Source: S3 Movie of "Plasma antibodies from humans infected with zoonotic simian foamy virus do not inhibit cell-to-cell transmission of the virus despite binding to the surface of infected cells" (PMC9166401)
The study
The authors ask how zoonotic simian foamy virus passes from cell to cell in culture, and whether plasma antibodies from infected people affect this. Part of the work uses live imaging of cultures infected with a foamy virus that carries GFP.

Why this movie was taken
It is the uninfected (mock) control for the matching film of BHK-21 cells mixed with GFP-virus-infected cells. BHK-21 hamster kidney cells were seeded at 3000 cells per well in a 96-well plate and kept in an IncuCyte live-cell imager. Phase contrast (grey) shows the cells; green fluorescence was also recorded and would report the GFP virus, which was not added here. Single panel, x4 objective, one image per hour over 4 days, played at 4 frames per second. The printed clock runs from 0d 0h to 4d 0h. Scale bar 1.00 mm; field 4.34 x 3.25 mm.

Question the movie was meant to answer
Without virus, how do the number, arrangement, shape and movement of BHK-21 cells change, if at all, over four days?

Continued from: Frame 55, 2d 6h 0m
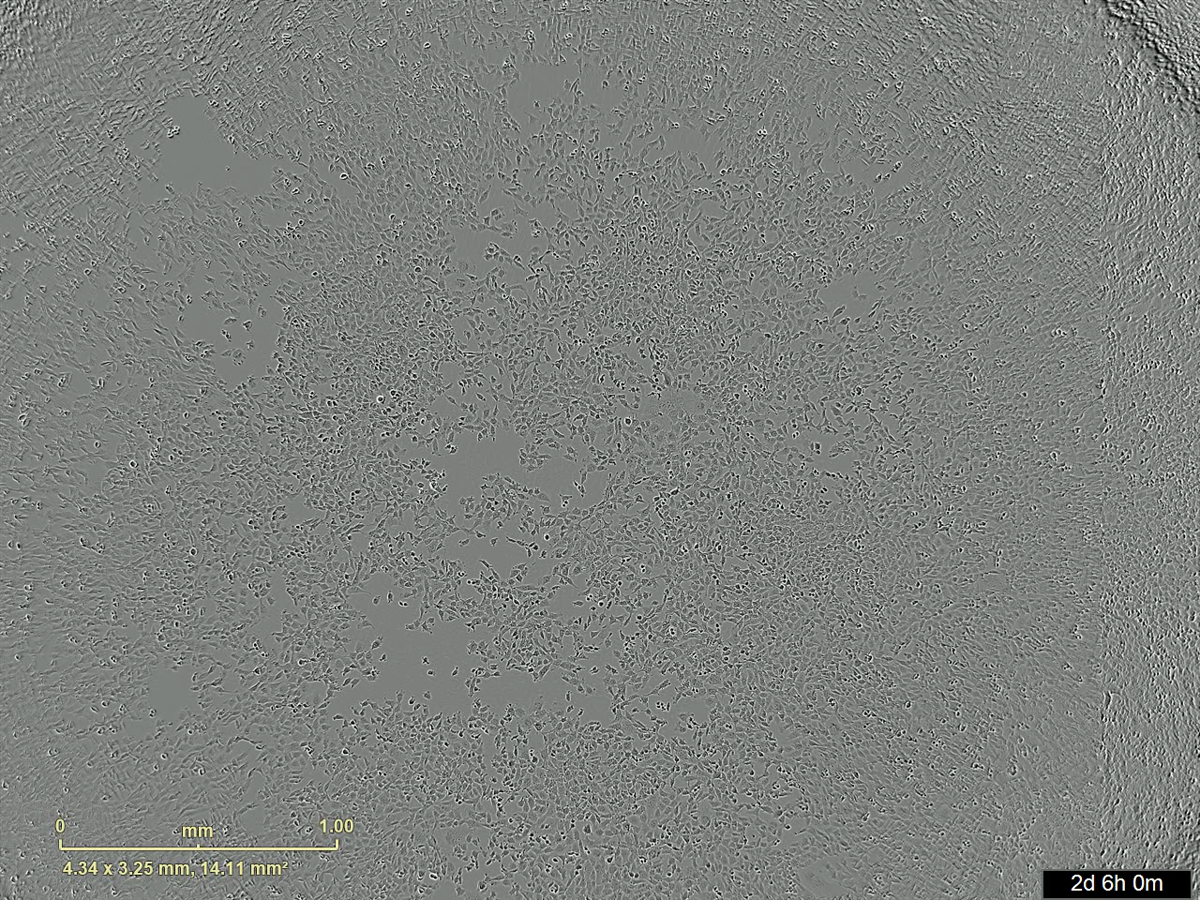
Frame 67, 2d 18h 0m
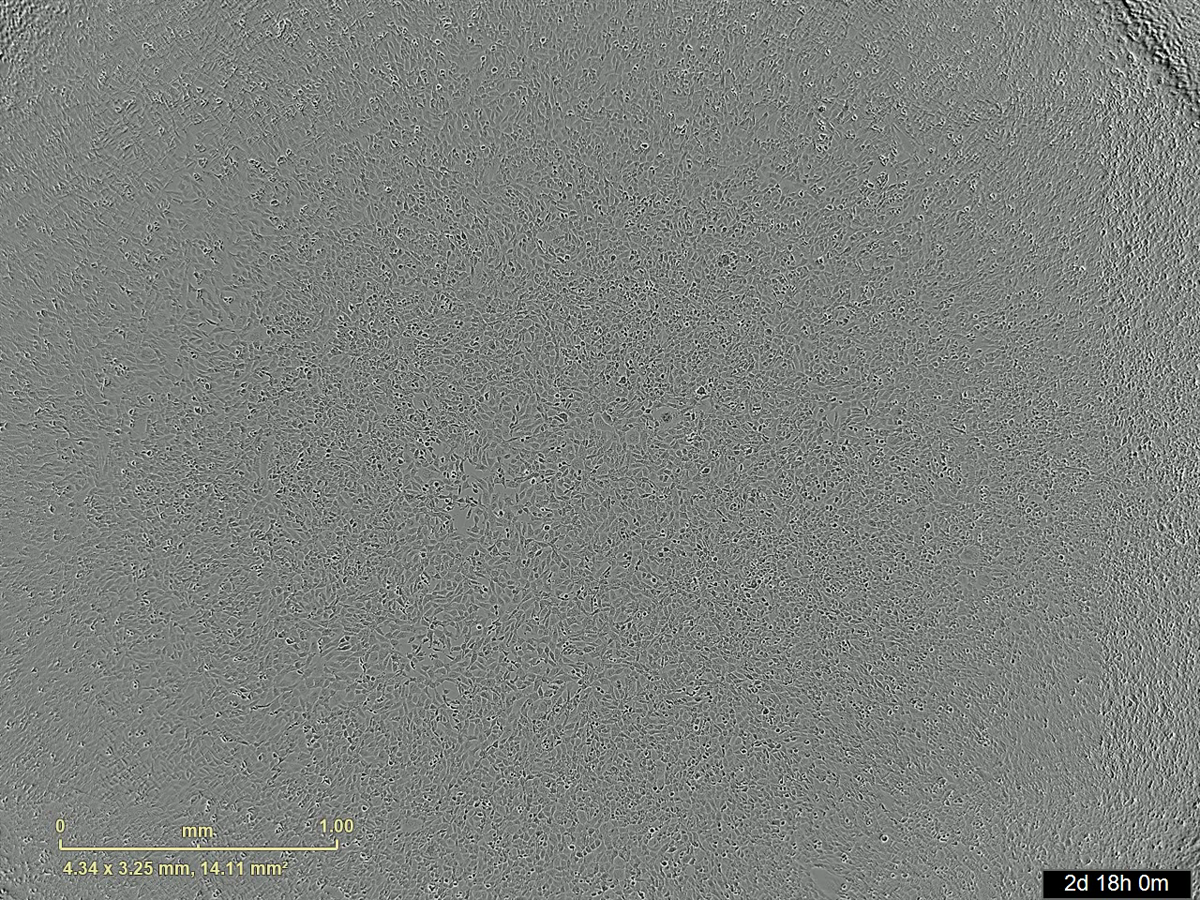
The BHK-21 cells are within a step of confluence, having closed nearly all bare islands in 12 hours. Narrow gaps disappear first, and the widest, left of the centre and toward the sparser side, shrink from roughly 350 µm to 130 µm across in about 9 hours, which supports the dependence on starting width. Borders moved more than 100 µm in less than one cell cycle, so crawling probably closed the gaps while division supplied cells. A few openings of about 100 µm or less remain at 2d 18h.

With no free edge left, the spindles once leading into gaps give way to a mosaic of small bodies. Cells in some former central gaps still look broader and flatter, probably because density has not yet evened out. Scattered rounded cells remain, so contact has probably not stopped division.

Both giant cells change with the crowding. The first draws in to a dark, granular body about 40 µm across from about 2d 8h. The second loses its wide thin sheet and by 2d 18h shows a similar dark centre with a flat rim. Pressed by neighbours, they have probably been forced from thin spreads into thicker, narrower shapes, although early death is not excluded. GFP remains absent.

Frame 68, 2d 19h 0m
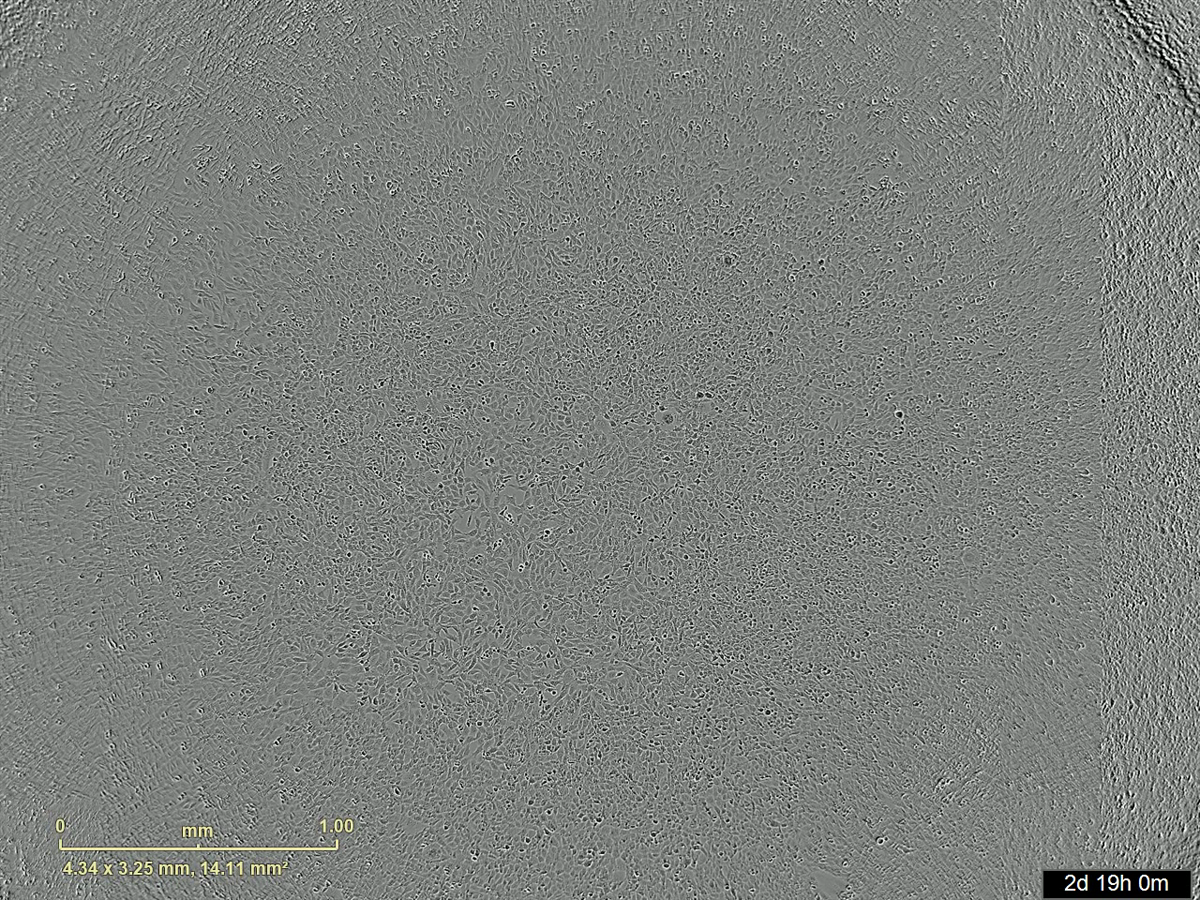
The BHK-21 cells are still sealing the last openings in their sheet. A few smooth, cell-free patches, roughly 100 µm or less across, persist near the centre. Over this hour one shrinks almost to nothing, while two others remain in place, one with a spindle lying inside it. That fits individual cells crawling or stretching in from the margin. The smooth zone around the dark, granular body at the centre is different: it is the remaining flat rim of the second giant cell, not open plastic.

Elsewhere the mosaic barely changes in character. Small refractile cells and doublets appear in partly different places, consistent with rounding for mitosis lasting about an hour, so division probably continues in the crowded layer. Both dark, granular bodies near the centre stay put. They were followed here as living, crawling giant cells, so they are probably giant cells narrowed by crowding rather than debris.

The coarse relief with a straight boundary beside the edge is optical. There is no evident GFP, and ordinary cells remain small and separate.

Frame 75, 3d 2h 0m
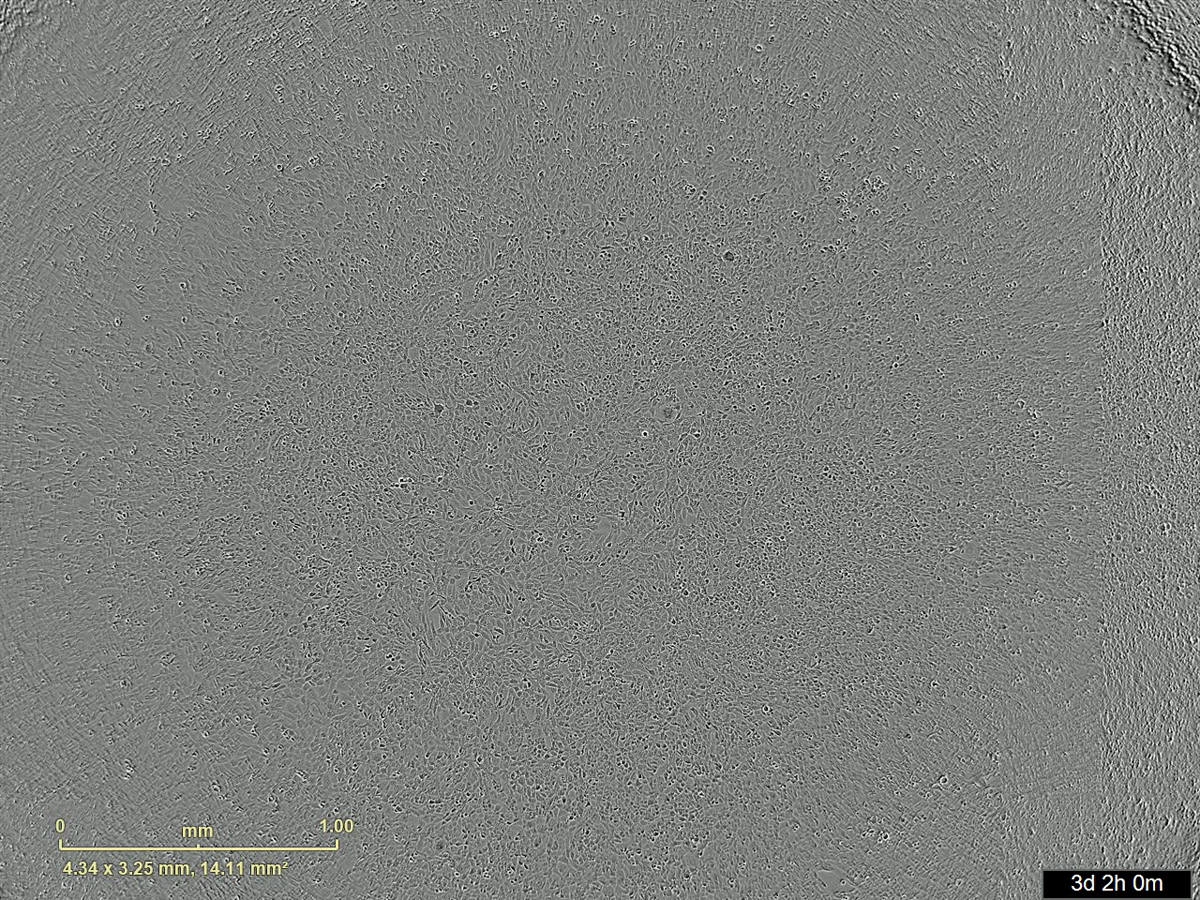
The BHK-21 cells have sealed their sheet and are now packing it more tightly. Over these 7 hours the last smooth openings near the centre disappear, by about 2d 21h, and the broader, flatter cells around them give way to smaller, closely set bodies and a local patch of parallel spindles. Continued division and local shuffling probably even out density, with neighbours aligning where they crowd. The change is gradual, without large-scale flow of the layer.

Small refractile cells still come and go, consistent with mitosis, although a falling division rate could not be detected without counts. One loose cluster of refractile cells toward the denser side persists throughout, changing shape, at a site where one of the last gaps had closed. That is too long for one mitosis, so it probably holds piled-up, loosely attached or dying cells.

The two dark, granular giant cells near the centre keep nearly the same places while small cells rearrange around them. A cell that crawled freely while gaps were open now hardly moves, probably because it is hemmed in by the packed layer. A smooth flat cell toward the denser edge has likewise narrowed and stopped. GFP remains absent, so such clusters and giant cells can form without virus.

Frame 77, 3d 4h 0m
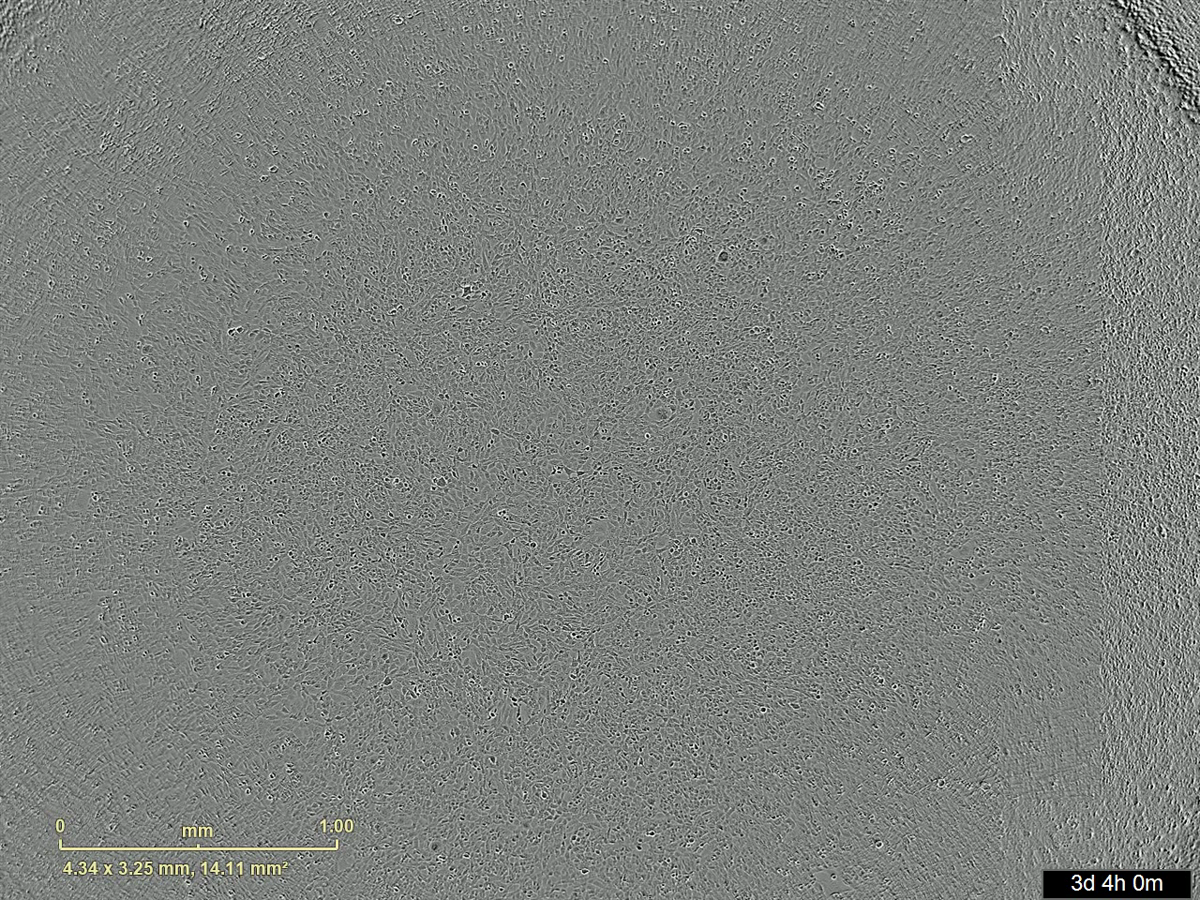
The BHK-21 sheet is in crowded turnover, with its overall architecture almost unchanged over these two hours. This is a small fraction of a cell cycle, so little net growth would be expected. Individual cells keep changing within the layer: most small refractile cells and doublets appear in different places from hour to hour, which fits continued mitotic rounding and local shuffling.

Left of centre, a smooth, flat area edged by refractile cells gives way at 3d 4h to a dark, angular, strongly refractile body about 40 µm across with bright cells beside it. A broad flat cell has probably pulled itself in there, whether for mitosis or from stress, although a drifting clump settling on the layer is possible. The loose cluster toward the denser side persists but looks less refractile.

The smooth patch toward the denser edge is a large, flat cell rather than an opening: since early on day 2 of the clock it has crept more than 100 µm, narrowed and kept a faintly granular interior as small neighbours packed around it. A flat cell that size could suggest a syncytium, but whether it holds several nuclei cannot be resolved, and GFP remains absent.

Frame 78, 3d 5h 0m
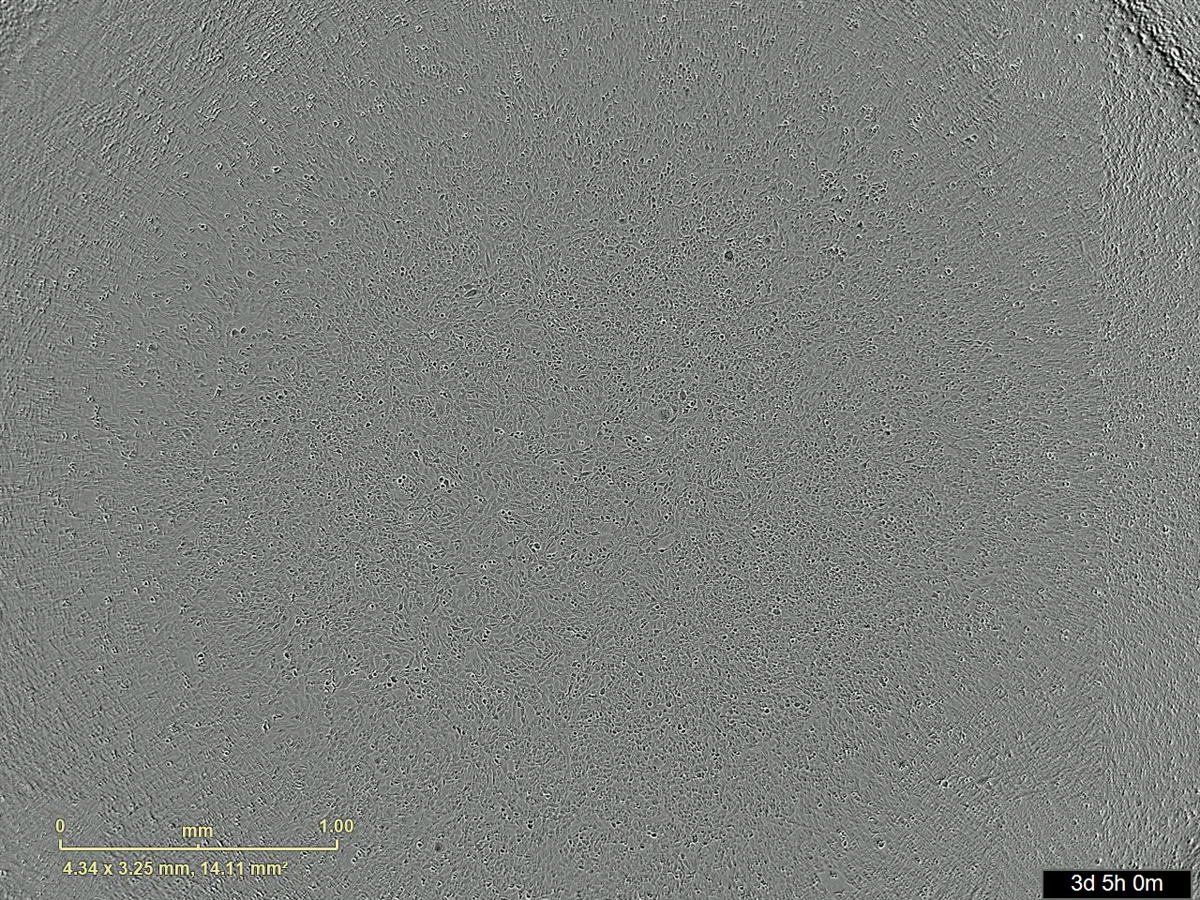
The BHK-21 sheet remains in crowded turnover, and one hour brings no clear change in density or overall arrangement. Most small refractile cells and doublets again occupy different places, consistent with brief mitotic rounding and local shuffling.

The angular refractile body left of centre has relaxed into a dark, lens-shaped cell about 50 µm long, among flat cells and with no gap at its site. So quick a change of shape in one place fits a large cell that contracted and is spreading again, better than a clump that drifted off. The loose cluster toward the denser side is still present, with further refractile cells scattered beside it, and its persistence continues to favour piled-up, poorly attached or dying cells over a single burst of mitosis.

The two smooth patches in that region, each under about 100 µm across, keep their places and outlines. The larger has been followed as a moving flat cell, and the other has a similar faint grain, so both are probably broad cells held in the packed sheet. GFP remains absent.

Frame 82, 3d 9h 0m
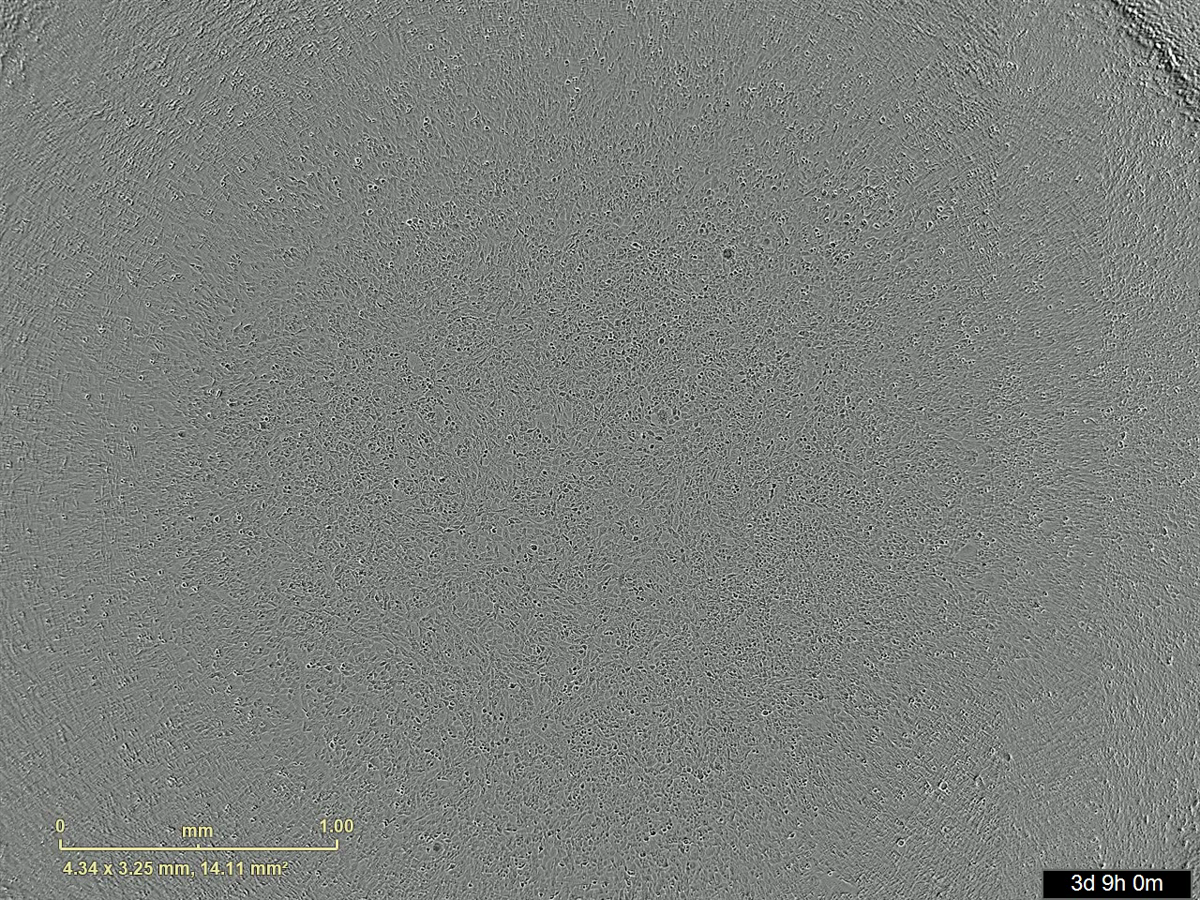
The BHK-21 cells continue to pack and turn over in a crowded sheet, with no large-scale rearrangement in these four hours. Most individual refractile cells and doublets again change places from hour to hour, as expected for mitosis and local shuffling. By 3d 9h fewer stand out among small, closely set bodies, but a slight focus change could cause this, so it is not evidence that division is slowing.

The loose collection of refractile cells between the centre and the well edge keeps its place for about three hours while its outline shifts, then loosens by 3d 9h. Asynchronous rounding of neighbours, or cells piled on the sheet, could explain it. Left of centre, the lens-shaped cell flattens back into the layer within an hour, completing its brief contraction without leaving a gap.

The smooth patch nearer the edge barely moves or narrows. As a broad, flat cell boxed in on all sides it has little room to crawl, whereas an opening facing motile neighbours would be expected to close. The dark giant cells near the centre also keep their places. GFP remains absent, and ordinary cells stay small and separate.

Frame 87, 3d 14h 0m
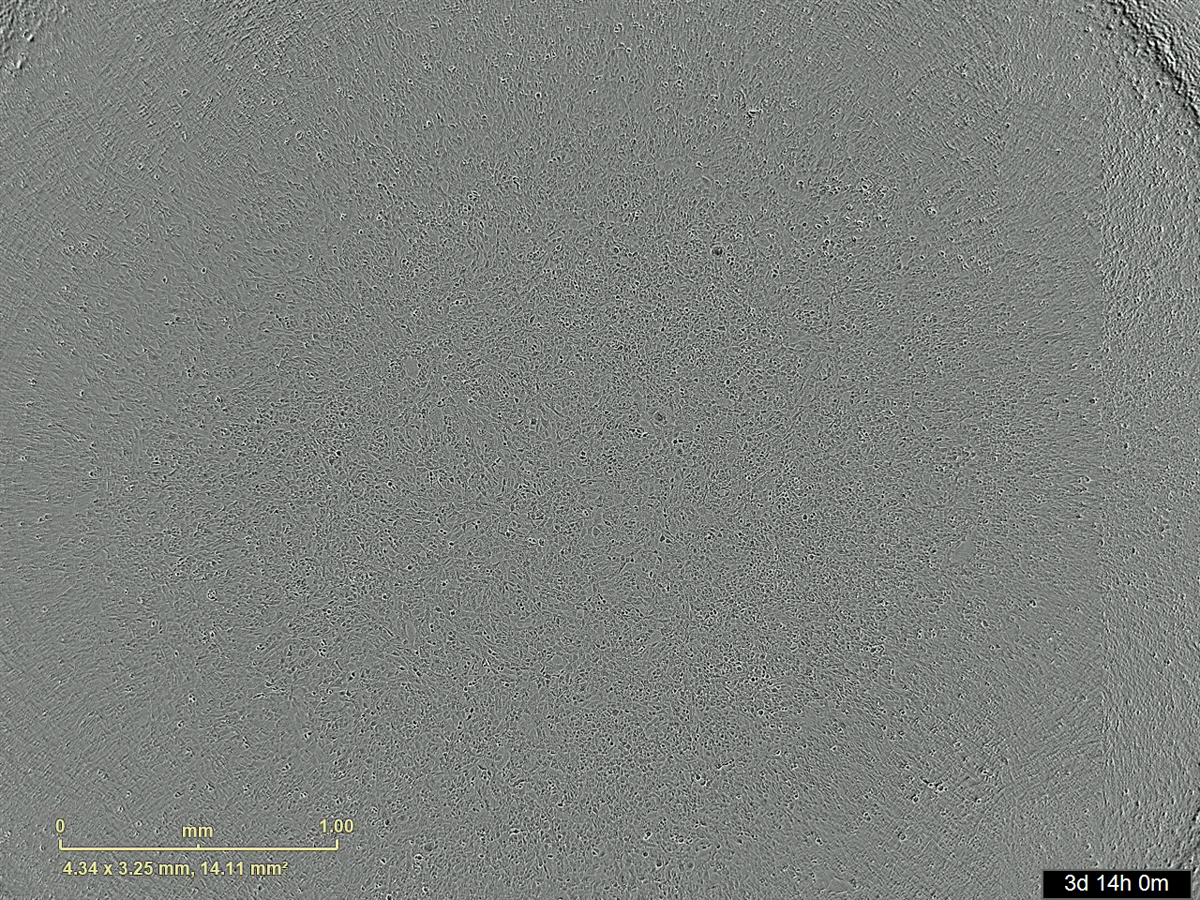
The BHK-21 cells stay in a crowded, slowly turning-over sheet, with no clear change in overall density or architecture over these five hours. This suggests that any cells still being added are absorbed by tighter packing or balanced by loss, but the rate of neither can be read at this scale.

Turnover shows more clearly in local groups. Between the centre and the denser edge, one group of refractile cells is distinct for about two hours and gone by 3d 12h, leaving no gap. Its cells probably rounded and respread, or were loosely attached and drifted off. The older loose collection nearby stays through 3d 14h while its members shift, so its loosening at 3d 9h was not the start of dispersal. About one refractile body in five now stays in place from one hour to the next, compared with about one in fifteen while gaps were closing. Such persistence favours piled-up, poorly attached or dying cells for a growing minority, although slower movement in a packed layer would contribute.

The dark giant cells near the centre also persist, moving only slightly with their neighbours. GFP remains absent, so crowding and clustering have continued without spread of a fusion-like change.

